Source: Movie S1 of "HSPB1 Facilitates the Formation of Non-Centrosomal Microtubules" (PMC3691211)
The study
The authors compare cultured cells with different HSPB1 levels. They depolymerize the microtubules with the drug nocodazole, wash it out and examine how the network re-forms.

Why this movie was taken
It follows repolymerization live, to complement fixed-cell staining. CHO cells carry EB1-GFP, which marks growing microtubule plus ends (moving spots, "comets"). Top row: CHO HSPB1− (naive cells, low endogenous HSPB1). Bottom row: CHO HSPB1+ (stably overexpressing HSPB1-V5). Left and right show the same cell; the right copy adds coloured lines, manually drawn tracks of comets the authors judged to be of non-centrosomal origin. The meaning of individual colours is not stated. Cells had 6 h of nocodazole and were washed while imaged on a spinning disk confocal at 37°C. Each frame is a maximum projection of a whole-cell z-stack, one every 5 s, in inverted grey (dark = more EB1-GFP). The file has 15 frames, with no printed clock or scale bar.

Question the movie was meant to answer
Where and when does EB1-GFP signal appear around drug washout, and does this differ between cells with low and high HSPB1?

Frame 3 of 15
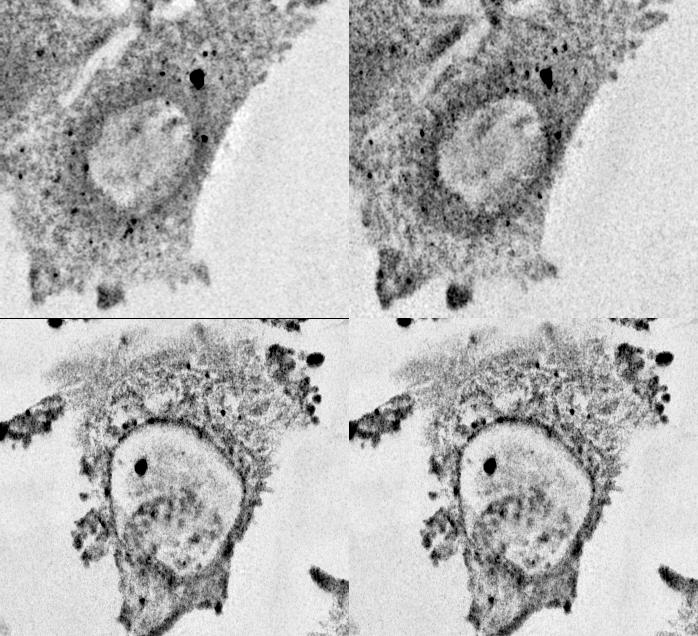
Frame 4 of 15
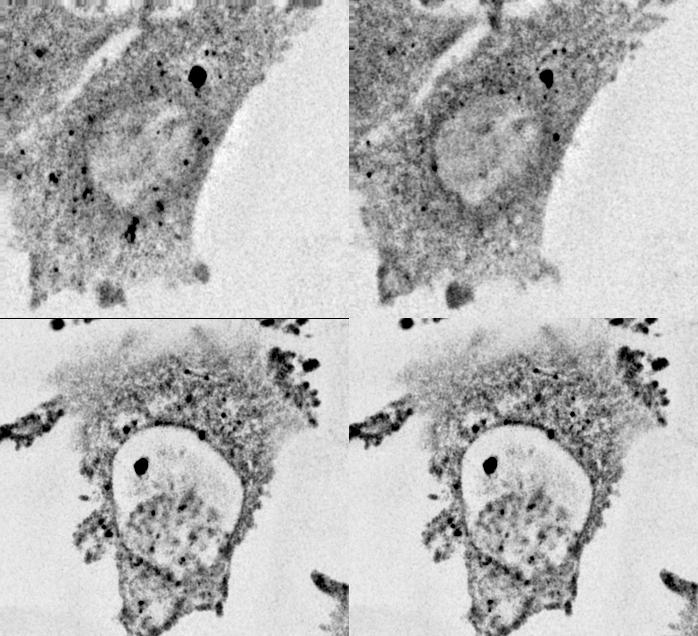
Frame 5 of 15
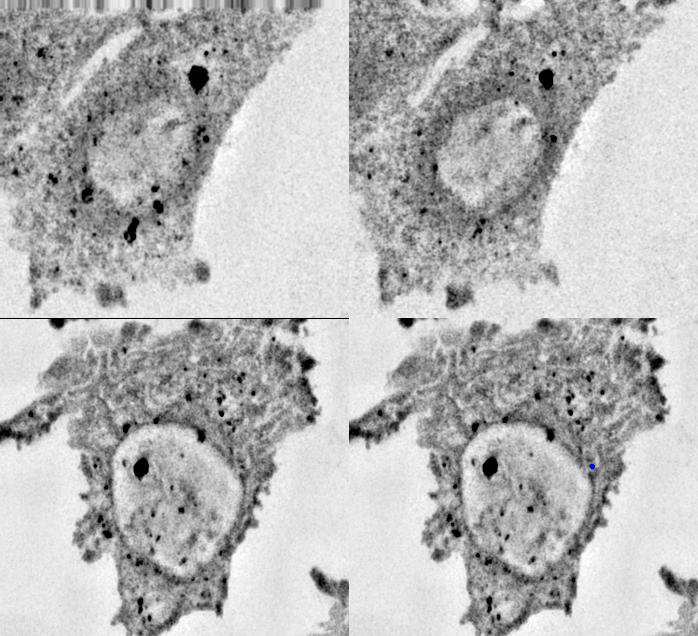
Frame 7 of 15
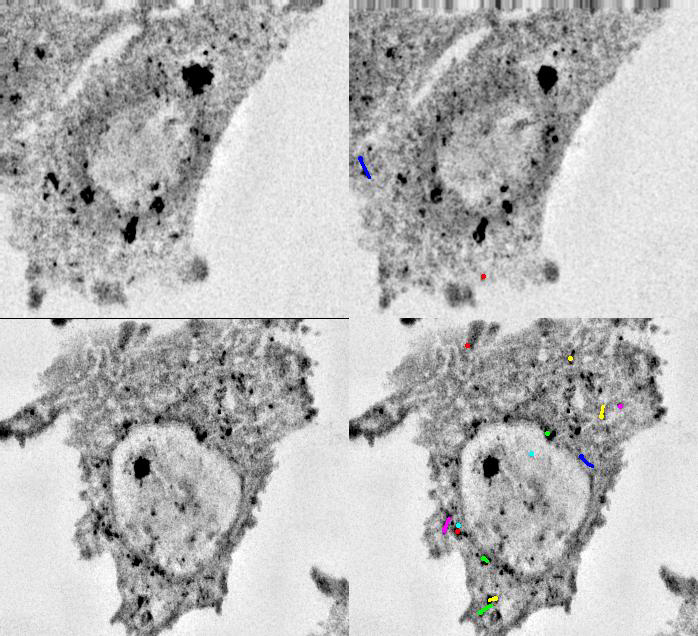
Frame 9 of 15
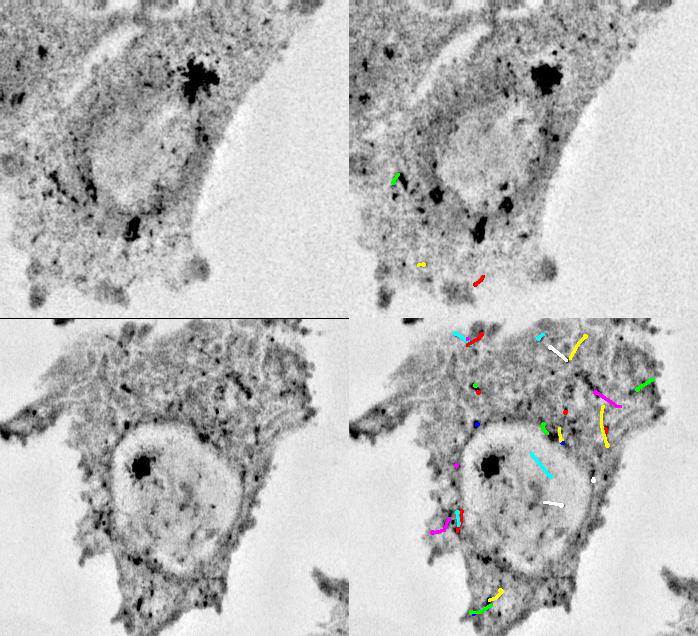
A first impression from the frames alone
Cytoplasmic clusters behave as one-shot bursts while the centrosome stays loaded. Seen: the cluster below the nucleus appears by frame 3, stays compact for roughly 30 s, then breaks up over frames 10–13. The left cluster disperses earlier, around frames 7–9. The centrosome sheds puncta but keeps a dense core to the end. Inference: cytoplasmic sites may hold a limited number of seeds or stubs that elongate once, whereas the centrosome keeps initiating. Different dispersal times within one cell argue against a single tubulin threshold acting alone. Packed short ends drifting apart could also explain it.

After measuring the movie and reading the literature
Cytoplasmic EB1 bursts scatter; centrosome comparison is confounded
After drug washout, four compact cytoplasmic patches of a microtubule growing-end marker in one cell build up and then shrink into dots at different times while the centrosome stays dark, but the centrosome was already dark before regrowth and the movie stops too soon to say whether the patches fire only once.

The decisive test, counting comets leaving each site after it scatters, cannot be made here: only one to three real frames follow dispersal. Whether the patches are one-shot is therefore open.

The scattering is real. The movie first needs repair: the upper left panel runs two frames ahead of its annotated copy and its last three frames are one frozen image. On the corrected 5 s timeline, 4 of 4 measured patches in the low-HSPB1 cell build up and lose at least half of their core area by the last real image; in the neighbouring cell 1 of 2 does. The left patch is largest at T9 and mostly gone by T13, while the patch below the nucleus peaks at T11 and still has 70% of its area at T14. Its further drop at T15 is less secure, because a static control spot also dims by 28% in that frame. Cytoplasmic background is flat from T10, so bleaching does not explain the earlier losses. In the HSPB1+ cell 5 of 7 sites end below half of peak, though that cell drifts in focus and dims late.

The contrast with the centrosome is weaker than it looks. Both centrosomes stay dark, but in the low-HSPB1 cell the core was already near saturation before regrowth, and the paper shows that CHO centrosomes keep microtubules through six hours of drug. Half of the saturated area gained after washout is lost again, although by a lower threshold 80% is kept; bright signal moves outward. It too sheds a first wave, from a larger, pre-existing core. The rising puncta around it are compatible with continued initiation but do not prove it.

Evidence on exhaustion is mixed. Three author tracks leave the left site from two start frames, but all before its half-loss, and none starts at a scattered site afterwards; the tracking rule would exclude late starts. One HSPB1+ site brightens again at frame 12, perhaps an overlapping comet. The stagger does not follow patch size, but uneven drug loss or overlap could produce it.

The simplest account is that short microtubules accumulate at local sites, probably Golgi elements, and their tips separate as they lengthen; site identity and mechanism are untested. The paper itself defines sites by bursts followed by comets and arrows these patches in Fig 2D. Golgi hot spots were known, and purified gamma-tubulin complexes can nucleate repeatedly. Only the per-site durations are left as new. Longer, unsaturated, faster imaging with a Golgi marker would settle it.

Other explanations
1. Limited seeds or stubs used once (first reader). FOR: left-nuclear site returns to background; no author track starts at a site after its half-loss, though tracks had to be followed for more than three frames, so late starts could not qualify. AGAINST: three tracks leave the left site from two start frames (8 and 10), so not a single synchronous release, but all precede its half-loss; HSPB1+ site b6 falls to 65 and returns to 106 at frame 12 (one site, no static-spot control in that cell, may be an overlapping comet). Only 1-3 real frames follow dispersal. About 12%.
2. Initiation continues at a lower rate as tubulin or factors are drawn into the growing array. FOR: the paper proposes tubulin competition. Not separable here; compatible with the best explanation. About 35%.
3. One tubulin threshold for all sites. The stagger speaks against the simplest form, but uneven washout, site geometry and projection overlap could stagger dispersal, so the reader's argument is weak.
4. Display artefact. Flat cytoplasm and the loss before T15 argue against it for the left patch; the T15 dip of the static spot means it contributes to the lower patch's last step. Under 5% for dispersal as a whole. That the centrosome "stays loaded" is largely saturation and pre-existing signal.
5. Mini-stacks fragmenting or drifting. No marker; blobs hold position before breaking. About 8%.

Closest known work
Nearest: PMC3691211 (source, opened): same cell, burst then comets stated. Left as new: only per-site burst durations and their stagger in one cell.
PMC4639703 (passages read): review stating that live nocodazole washout reveals nucleation "hot spots" within single Golgi stacks, citing Efimov 2007; lifetimes not in the passages read. Efimov 2007 itself was not found or read.
PMC9782006 (passages read): EB3 comets at centrosomes about 17-18 per min, Golgi nucleation differing about threefold between cell lines; no burst exhaustion.
PMC9879976 (passages read): ch-TOG massed at centrosomes in nocodazole disperses within 5-30 s of regrowth; similar timing, different protein and site.
PMC10940162 (passages read): gamma-tubulin complexes can re-nucleate in vitro, more so with CDK5RAP2; templates need not be single-use.
PMC5601897 (passages read): PolD1 overexpression nearly abolishes Golgi regrowth while centrosomes form smaller asters; fixed cells.

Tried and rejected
A local median background gave a false collapse of the centrosome core (193 to 2 px) because the aster filled the filter window; replaced by a fixed cytoplasmic background. The same caution applies to the ring counts in a check, so the outward rise is a direction, not a rate. Puncta counts around cytoplasmic sites gave no clear post-dispersal emission: they detect the centrosome's rise but not single comets above background. Size as cause of the stagger: no correlation, few hand-picked sites. Second firing at HSPB1+ site b6: not claimed.

